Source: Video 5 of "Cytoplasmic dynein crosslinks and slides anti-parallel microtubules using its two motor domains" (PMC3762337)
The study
The authors use purified dyneins and fluorescent microtubules in vitro, plus experiments in human cells, to ask how dynein might organise microtubules and which parts of the motor matter.

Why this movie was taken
It tests Dyn1 387kD, a GFP-tagged budding yeast dynein heavy chain (amino acids 732-4092) that lacks much of the tail and has no accessory subunits, but was designed to keep its natural dimerisation region. There are no cells. Red- and green-labelled microtubules (pig brain tubulin, GMP-CPP, taxol) were mixed with the motor and put on a streptavidin-coated coverslip. In this assay the green microtubules also carry biotin, which fixes them to the glass; yellow is red and green overlapping. The motor's GFP might add to the green signal; the paper does not say. Buffer with 1 mM ATP was added and one bundle was filmed by TIRF microscopy. Single panel, 50 frames over 250 s in total (about 5 s apart); no clock or scale bar in the frames.

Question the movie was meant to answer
After ATP is added, do the microtubules in the bundle change position relative to one another, and if so, how?

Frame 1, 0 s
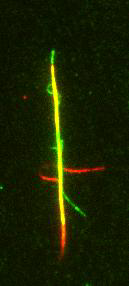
The bundle is a minimal two-part system: stabilised microtubules and dimers of a truncated yeast dynein, with no accessory proteins. Each dynein heavy chain carries an AAA+ ring that hydrolyses ATP and a stalk that binds the microtubule, and a dynein normally walks toward the minus end. If the dimer's two motor domains hold different microtubules, they could crosslink them, and with ATP their stepping could slide the filaments. Antiparallel neighbours would be expected to slide apart, while in parallel ones the two heads' movements should largely cancel. The experiment probes whether this dimer, lacking much of its tail, can do so. GMP-CPP and taxol suppress growth and shrinkage, so a change in overlap should mean transport.

In this first frame the microtubules are tightly bundled, presumably by the motor. Biotinylated, glass-anchored filaments and non-biotinylated ones overlap along most of the shaft. A short biotinylated segment protrudes alone at one end, and a longer non-biotinylated segment at the other, where it dims, perhaps by lifting from the TIRF field. Two non-biotinylated filaments project sideways mid-bundle, and a biotinylated one splays out below them. Motor GFP could add to the biotinylated signal. Filament polarity is not marked, and a single frame cannot show whether sliding has already begun.

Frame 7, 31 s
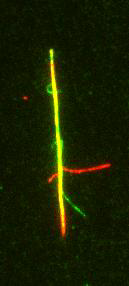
Relative sliding is now under way, so the dimer can probably crosslink microtubules and step on them even without much of its tail. At the upper end, a non-biotinylated filament enters the bare anchored tip from about 10 s and fills it by 31 s, a steady advance along an anchored track. The splayed biotinylated filament and the small upper side loop stay put, which argues against stage drift.

At the lower end, a faint, flexible non-biotinylated tail appears between 10 and 20 s and is gone by 26 s. It lengthens within one frame by roughly ten times what the upper front covers in the same time, then vanishes as fast. A free end swinging into and out of the TIRF field explains this better than motors pushing a filament out until it detaches, so it says little about sliding direction.

Mid-bundle, the longer sideways projection lengthens gradually. The shorter one bends while its root creeps up along the bundle, so it may be carried by motors. Between them and the upper loop, a biotinylated stub bends into a small hook.

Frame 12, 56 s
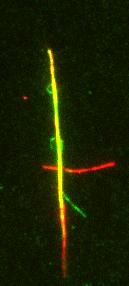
Dynein-driven sliding continues at the upper end, where the non-biotinylated filament has filled the anchored tip and its end pokes just past it by 36-41 s. The protruding end then dims, and only a faint trace lies beyond the tip at 56 s, probably because the free part lifts from the TIRF field.

At the lower end, little changes until 41 s; a faint non-biotinylated tail appears by 46 s and is brighter and much longer at 56 s. It appears far faster than the filament moves at the other end, so most of this is probably a free segment dropping back into the TIRF field, perhaps the one seen at 10-20 s. A fresh extrusion is possible but not needed, and opposite transport at the two ends is not shown.

Mid-bundle, the bent projection straightens abruptly between 41 and 46 s, perhaps when dynein crosslinks let go. Its root keeps climbing along the bundle toward the level of its partner, which lengthens slightly. The biotinylated hook just above also begins to open into a loop.

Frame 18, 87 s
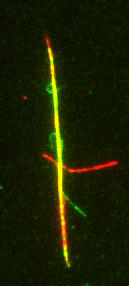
Dynein now slides non-biotinylated filaments in the same direction at both ends of the bundle. At the upper end, the filament reappears beyond the anchored tip from about 61 s and forms a dim segment that is longer by 87 s. At the lower end, the tail's tip moves inward between 61 and 87 s by about 5% of the bundle's length. Its brightness fluctuates at 66-71 s as it lifts and settles, but whenever it is clearly in the field it lies nearer the bundle. The anchored tip, small upper loop and splayed filament hold nearly still, so the cargo is moving relative to them.

Signal in the biotinylated-tubulin channel sits at the tail's tip and moves inward with it. It could be GFP-dynein held there or a stretch of unanchored biotinylated tubulin.

Mid-bundle, the short arm pivots between 61 and 66 s and its root draws level with, then passes, that of the longer arm, which creeps outward. The biotinylated loop just above lengthens as its upper root climbs. From 77 s a non-biotinylated bulge, probably a bent or loose filament, also appears near the root of the splayed filament, moving upward. Several filaments are thus being carried the same way.

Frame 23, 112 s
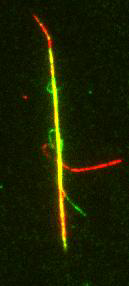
Dynein keeps sliding filaments toward and out of the upper end. The non-biotinylated segment beyond the anchored tip more than doubles in visible length at 97 s, then extends slowly to 112 s. A faint trace already lies beyond the segment at 92 s, so the jump is probably the dim distal part dropping into the TIRF field; the slow creep better reflects motor stepping.

At the lower end the tail continues to draw inward, its tip and the patch in the biotinylated-tubulin channel moving steadily together toward the bundle by nearly a tenth of the bundle's length. The shared steady motion makes transport more likely than lifting out of the field. Minus-end-directed dyneins on oppositely oriented neighbours could pull it this way, at a pace comparable to the creep at the upper end. The patch travels with the filament, so it is not fixed to the glass.

Mid-bundle, the biotinylated loop keeps lengthening as its upper root climbs, and the non-biotinylated bulge moves up to the root of the splayed filament. The long arm advances slightly, while the short arm bends at 107 s and curls dimly by 112 s, perhaps drawn inward or just flexing as a loosely held end.

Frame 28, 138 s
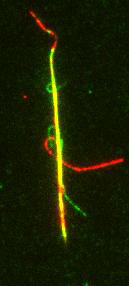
Dynein now appears to push on a filament that cannot move freely, and the filament buckles. Beyond the upper tip, the non-biotinylated segment's visible contour grows by nearly three times as much as its distal end advances, so the extra length bows sideways into a sharp kink. A patch in the biotinylated-tubulin channel on this segment moves steadily outward, marking real transport rather than a change of focus. The distal part is probably held back, perhaps by sticking to the glass or by motors there. The biotinylated upper tip, which I had treated as fixed, also bends sideways, so it is only loosely anchored and bears some of the load.

The lower tail continues its inward movement, now slower, supporting transport over a brief flicker. The non-biotinylated bulge climbs past the root of the splayed filament.

Mid-bundle, the curled short arm brightens at 117 s, probably by settling into the TIRF field. By 138 s its curl has shifted up along the bundle and seems to touch it; dynein may be recapturing its end. The biotinylated loop beside it lengthens further upward, and the long arm creeps outward.

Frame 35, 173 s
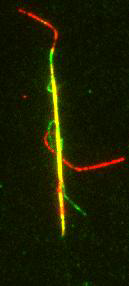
Dynein has now moved the upper non-biotinylated microtubule almost to the end of its track. From about 148-153 s a stretch of the biotinylated tip is left bare between the bundle and a short remaining overlap at the very end. This gap marks the trailing end of the expelled filament and shows it sliding out, since its outer part lengthens. The overlap shrinks quickly until about 153 s, then only slowly; fewer motors can bridge a short overlap, though the last ones may simply hold on. The kink eases into one broad bend between 143 and 148 s, probably because a stuck distal part let go and released stored bending.

The lower tail keeps creeping inward. Mid-bundle, the curled arm opens into a shallow arc along the biotinylated side loop, perhaps crosslinked to it, and its root climbs, while the long arm barely advances.

Biotinylated filaments are not all fixed either. The mid-bundle loop keeps lengthening as its upper root climbs the bundle, so a loosely anchored filament is probably being drawn along or peeled off. The small upper loop, which I called still, instead shrinks toward the bundle, as if dynein were zipping in slack.

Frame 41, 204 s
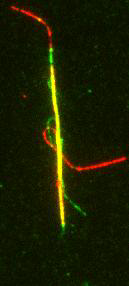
Dynein has pushed the upper non-biotinylated microtubule to the limit of its track. The last visible overlap at the biotinylated tip disappears by about 184-189 s, yet the filament still meets the tip end to end at 204 s, so a few motors within an unresolvably short overlap may hold it. Its distal end and the patch on it keep moving outward, but its contour hardly lengthens. The broad bend opens and the tip straightens, so much of this motion is probably stored bending being released as pushing fades. The dimming near the tip at 189-194 s is probably brief lifting out of the TIRF field.

At the lower end, the non-biotinylated filament draws inward steadily, leaving a faint stub of biotinylated-channel signal behind; this differential movement strengthens the case for sliding.

Mid-bundle, the short arm curls until its end seems to touch the bundle, probably recaptured by dynein, while the long arm creeps outward. The small upper biotinylated loop flattens further, consistent with continued zipping.

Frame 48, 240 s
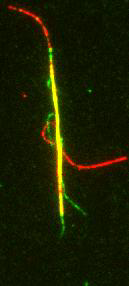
Dynein keeps sliding non-biotinylated microtubules up through the bundle. At the lower end a trailing edge retreats steadily, while the biotinylated-channel stub it exposes lengthens without its tip moving away. The stub is therefore probably an anchored biotinylated microtubule that serves as track, unlike the earlier patch that travelled with the tail's tip. Non-biotinylated signal also advances into the bare upper tip from about 230 s, so the same filament, or another of like orientation, is probably following the expelled one. These movements share a direction, and no clear sustained transport the other way has been seen.

The expelled filament advances only slightly and still meets the tip, its bend relaxing, so little active pushing seems to remain.

Mid-bundle, the points where both arms and the longer biotinylated loop meet the bundle keep shifting upward, perhaps as dynein draws them along or zips and peels filaments. The small upper biotinylated loop becomes compact, while the splayed filament stays almost in place.

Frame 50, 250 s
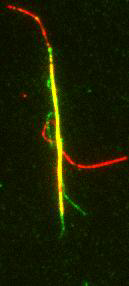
Dynein is still sliding a non-biotinylated microtubule toward the upper tip when the movie ends. Its leading edge advances frame by frame along the exposed biotinylated track, leaving only a short bare stretch. The lower trailing edge barely retreats in these 10 s, so it remains open whether the same microtubule spans both ends.

The expelled filament still meets the tip, and its distal end scarcely advances. Its proximal part straightens, concentrating the bend near the patch in the biotinylated-tubulin channel. This looks more like elastic rearrangement, perhaps around a sticking point, than renewed pushing. The long side arm's base edges upward while its far end stays put, consistent with slow zipping in or drawing along by dynein.

Overall, microtubules in this bundle do slide relative to one another, mostly upward, over a largely static scaffold. Without much of its tail or any accessory subunits, the dynein dimer probably retains crosslinking and sliding ability, although this movie alone shows neither filament polarity nor a no-ATP control.

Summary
Dynein dimers probably crosslink neighbouring microtubules and use ATP to step along them, sliding loosely held filaments along a mostly static, glass-anchored scaffold. At the upper end, non-biotinylated signal enters the bare anchored tip from about 10 s, fills it by 31 s, pokes past it at 36-41 s and forms a lasting segment beyond it from 61 s. By 138 s this filament has buckled, probably because its distal part was held back. Its trailing end clears the bundle from 148-153 s, and visible overlap is lost by 184-189 s, yet it still meets the tip at 250 s. At the lower end, a faint tail appears at 10-20 s, is lost by 26 s and returns at 46-56 s. From 61 s its tip moves steadily inward, initially by about 1% of the bundle's length every 5 s and later more slowly, finally exposing biotinylated track. From about 230 s another non-biotinylated edge advances into the bare upper tip. Mid-bundle, the long side arm nearly doubles in visible length, a biotinylated loop lengthens, and the root of the short arm climbs throughout, followed later by that of the long arm.

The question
Yes: microtubules slide lengthwise relative to one another. The clearest evidence is the anchored upper tip: bare at 0 s, filled at 31 s, passed by an outgoing filament at 138 s, bare again at 204 s and largely refilled at 250 s. The splayed anchored filament and specks on the glass shift together by only about 1% of the bundle's length, far less than the sliding, and stabilised tubulin makes growth unlikely. Sustained movement along the bundle is toward the upper end, at both ends and along the side. The early lower tail fits a single trailing end that flicks in and out of the TIRF field while being drawn inward: the later inward track, extended back, places that end near or beyond the image edge at the start. Opposite transport is therefore not shown. The movie answers the positional question clearly but the mechanism only partly: polarity is unmarked, so antiparallel sliding is not shown, and one bundle without a no-ATP control cannot prove that ATP-driven stepping is the cause.

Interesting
First, the outgoing filament kinks at 138 s and relaxes later, suggesting that motors in the bundle together push hard enough to buckle it against a sticking point. I am fairly confident of compression, less so of its source. Measuring curvature while varying motor density, or holding the distal end in an optical trap, would test this.

Second, the expelled filament stays at the anchored tip for about a minute after visible overlap ends. A few dyneins may hold microtubule ends together, relevant to end-to-end tethering; glass sticking of the distal part is equally plausible here. In the study's film of a single overlap slid by a GST-linked dynein dimer (Video 4), the moving microtubule also stops at the track's end and pivots there, which favours a tether. Single-molecule imaging of dynein in a separate colour, with polarity-marked microtubules, could decide.

Third, side filaments are carried too. The short arm's root climbs by nearly a fifth of the bundle's length, and the root of the mid-bundle biotinylated loop by about 15% as the loop lengthens, while the small upper loop shrinks. Both arms gain visible length, more than a short stretch crossing the bundle between their roots could supply, so they are probably two filaments. Dynein may draw, peel and zip filaments within one bundle, though passive crosslinking could contribute; confidence in the mechanism is low. Comparing ATP, no ATP and an ATPase-dead motor would separate stepping from binding.

